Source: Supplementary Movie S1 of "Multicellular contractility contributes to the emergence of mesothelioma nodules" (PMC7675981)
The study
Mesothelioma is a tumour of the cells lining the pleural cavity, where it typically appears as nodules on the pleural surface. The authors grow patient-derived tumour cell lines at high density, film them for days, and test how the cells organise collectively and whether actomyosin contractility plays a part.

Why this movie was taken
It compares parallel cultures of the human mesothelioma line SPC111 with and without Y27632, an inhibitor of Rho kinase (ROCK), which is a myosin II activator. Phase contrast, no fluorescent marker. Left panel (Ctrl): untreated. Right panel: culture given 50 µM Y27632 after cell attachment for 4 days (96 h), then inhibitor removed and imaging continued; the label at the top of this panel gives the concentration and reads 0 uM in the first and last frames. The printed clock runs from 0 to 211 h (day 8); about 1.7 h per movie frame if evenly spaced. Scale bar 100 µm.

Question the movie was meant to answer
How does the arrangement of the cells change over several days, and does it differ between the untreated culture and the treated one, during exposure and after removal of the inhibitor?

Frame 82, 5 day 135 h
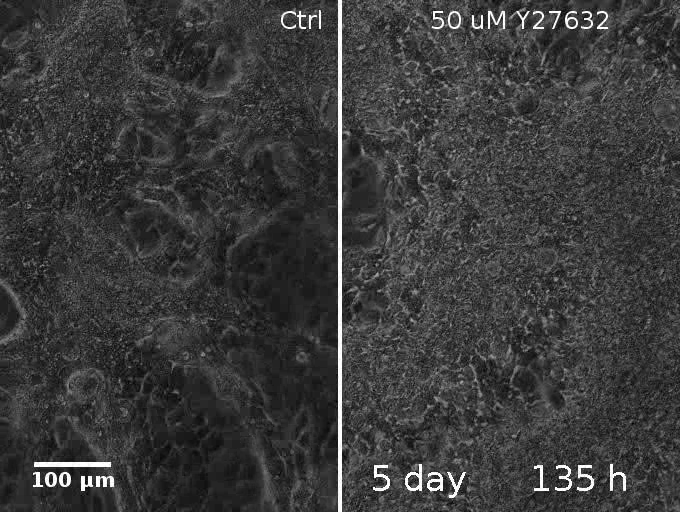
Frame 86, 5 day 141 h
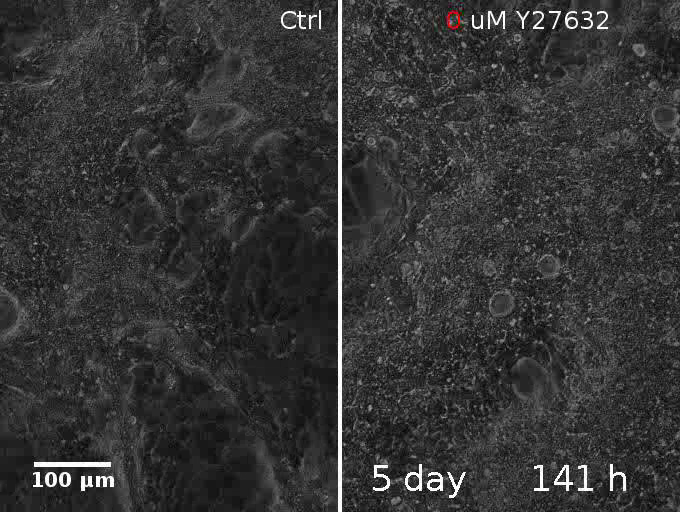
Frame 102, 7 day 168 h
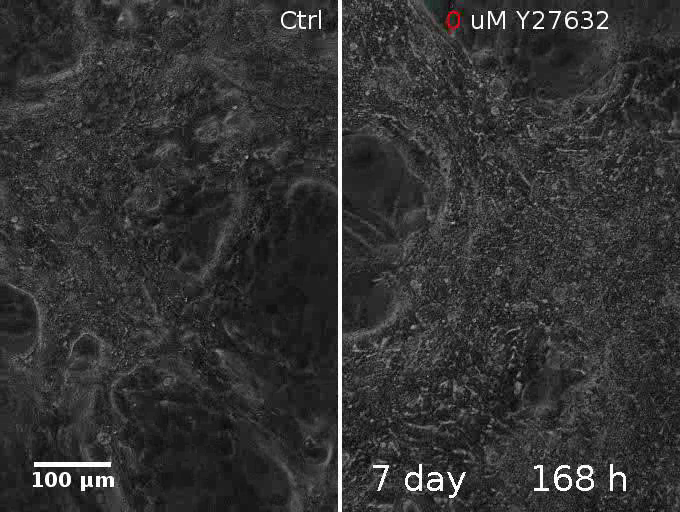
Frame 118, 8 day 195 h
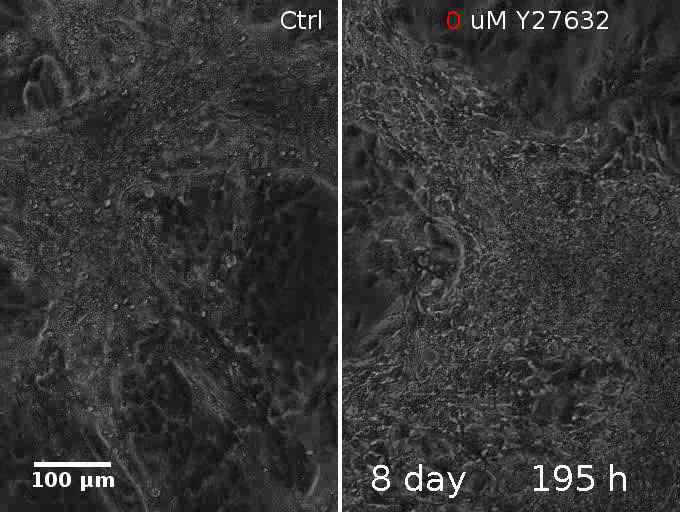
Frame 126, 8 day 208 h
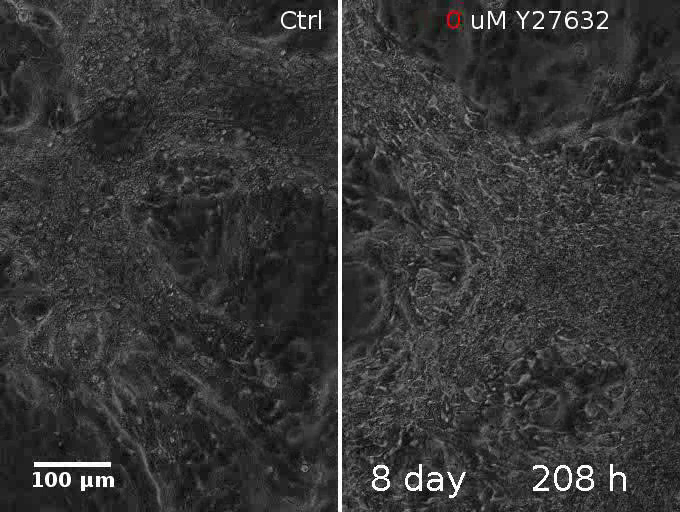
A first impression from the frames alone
After washout, thin domains appear to regrow from patches that survived inhibition, and only from some of them. Seen: a thin, smooth or polygonal patch recurs at the near edge through most of the 50 µM period, and outlined cells persist along the top. After the label returns to 0 µM, the expanding smooth domains arise at the near edge and the top far corner. The central remnant becomes a small dark pit (about 150-161 h) and later outlined cells among granular ones, but does not expand into a broad domain. Inference: the sheet may keep a structural memory of weak or thin sites through days of ROCK inhibition. Restored tension could then enlarge only patches that are large enough or already have a smooth rim, as in nucleated dewetting. The notes treat regrowth as field-wide recovery and do not test this dependence on site. With three sites in one field, it is a hypothesis.

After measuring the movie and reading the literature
Thin patches survive ROCK block; few later widen
When a contraction-blocking drug is washed off sheets of mesothelioma cells, most of the later thin areas in two filmed cultures (6 of 8) trace back to thin patches already present, but other patches stay small or close, and neither patch size nor a smooth rim has been shown to decide which.

What could not be tested comes first. No movie measures tension or local flow around each patch, and all eight large final thin domains in the two Y27632 fields are cut by the frame edge. The rule that decides which patch widens is therefore open.

Crowded SPC111 mesothelioma cells pull themselves into thick nodules with a thin epithelioid layer between. The reader noticed that after ROCK inhibitor washout thin domains seemed to regrow from surviving patches, and only from some.

The observation holds. Using low fine texture as a mark of thin layer, the top-right site grows from 464 px at the last drug frame to 17155 px at 211 h; the left-edge site rises from 3157 to 11191 px by 168 h, then falls to 6151; the central remnant ends at 1200 px. Three of three final domains trace back to before washout. Texture and brightness change at medium exchange, so the first-step increase should not be over-read.

Two points weaken the reading. The movie is cropped: Supplementary Fig. S3g,h appears to show the same field in full, and there the 'near-edge domain' is a bounded two-lobed patch only modestly larger after three days. So only the top-right domain really broadens. And untreated cultures keep their thin area over the same hours (57% against a 29% shift null; S3 46% against 21%; treated 67% against 25%). Inherited sites need no special memory; the drug simply leaves the gaps.

Movie S4, a 100 µM Y27632 washout, has many patches. Three of five final domains trace back; one enters from outside the frame and one appears late at the right edge. The lower-right patch widens and merges; isolated central patches end small, shrink or vanish. Unequal fate thus repeats in one further field. Rim smoothness fails: two patches smooth-rimmed around washout shrank or closed. Size is undecided: the largest fully visible patch grew, but a 2743 px edge patch was lost and smaller ones were absorbed by growing neighbours. In blebbistatin washout (S2), by eye, thin sites keep their place without lasting expansion.

The best account is ordinary: restored contraction, by inference, pulls thick mass off existing gaps, and gaps that merge win over isolated ones. The paper's model already amplifies inhomogeneity and expands gaps, and its supplementary figure shows the pattern without comment. Hole opening and active dewetting are known in smooth muscle sheets, hole closure versus persistence in epithelial models. What I did not find in print is patch-by-patch fate after washout. Many uncropped fields, with patches sized beforehand and flow measured, would decide it.

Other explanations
1. Neighbourhood rather than patch property: fate set by merging and position in the contracting mass. For: winners merge and reach the edge, losers lie inside the tracer-dense field. Against or missing: local flow around each patch was not measured. About 50%.
2. Nucleated dewetting with a critical size. For: the largest fully visible S4 patch grows; in S1 the top component (2507 px including area near the label) was larger than the central remnant (747 px). Against: in S4 a 2743 px edge patch and the 2118 px patch D were lost or shrank while smaller ones (1323, 1507, 423 px) were absorbed into growing domains; winners are edge-cut. About 25%, undecided.
3. Smooth rim as predictor: contradicted in S4. About 5%.
4. Drug-specific structural memory. Against: untreated cultures keep thin area over the same clock (S1 control 57% against 29%; S3 46% against 21%). In the S1 control 4 of 7 final components trace to before frame 86, against 6 of 8 after washout, too few to separate. About 10%.
5. Cropping artefact: real for the left site. Supplementary Fig. S3g,h appears to be the same field uncropped; there the near-edge site is a bounded two-lobed patch, only modestly larger after 3 days (about 1.3 times, by eye). The match of field is by eye.
6. Focus change at medium exchange: may explain part of the frame 85-86 step, not growth to 211 h.

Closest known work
Nearest outside paper: PMC10008632 (opened in passages): smooth muscle sheets open holes by contractility and retract by active dewetting into clusters; blebbistatin slows it. Same kind of process; in the passages read, no fate of pre-existing gaps after long inhibition and washout.
PMC7675981 (source, opened in passages): same cultures; amplification of inhomogeneity in the model and recovery after washout, reported as field averages without per-patch fate.
PMC13469578 (opened in passages): model of hole formation in epithelial monolayers; holes close or persist with activity and substrate friction. No washout or inherited sites, and true cell-free holes.
PMC6458407 (abstract only, not opened): pores above a critical radius grow, smaller ones close, in films and bilayers; analogue of the size rule.
Left as new: only the patch-by-patch unequal fate after washout, from two Y27632 fields.

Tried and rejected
Texture threshold alone on S4 misses polygonal patches (A, B partly), reads overlay text and late compact zones as thin, and bridges patches; sites were re-read by eye and with fixed 50 px circles at three thresholds. In those circles A rises briefly after washout (0 to 2851 px at frame 42, threshold 0.62) and falls to 372, and C fluctuates, so 'stays small' for them is the end state, not a steady one. The late rise at site F (frames 54-58) looks like dark compact mass, not a reopened patch. Large stage shift at washout rejected (about 2 px). Earlier idea that the S1 top site was smaller than the central remnant dropped: it depended on excluding the label area. S4 shift test (70% against 37%, p=0.007) was not corrected for tissue drift. Searches on dewetting, washout, hole size and SPC111 found no report of inherited thin sites. S2 judged by eye only.

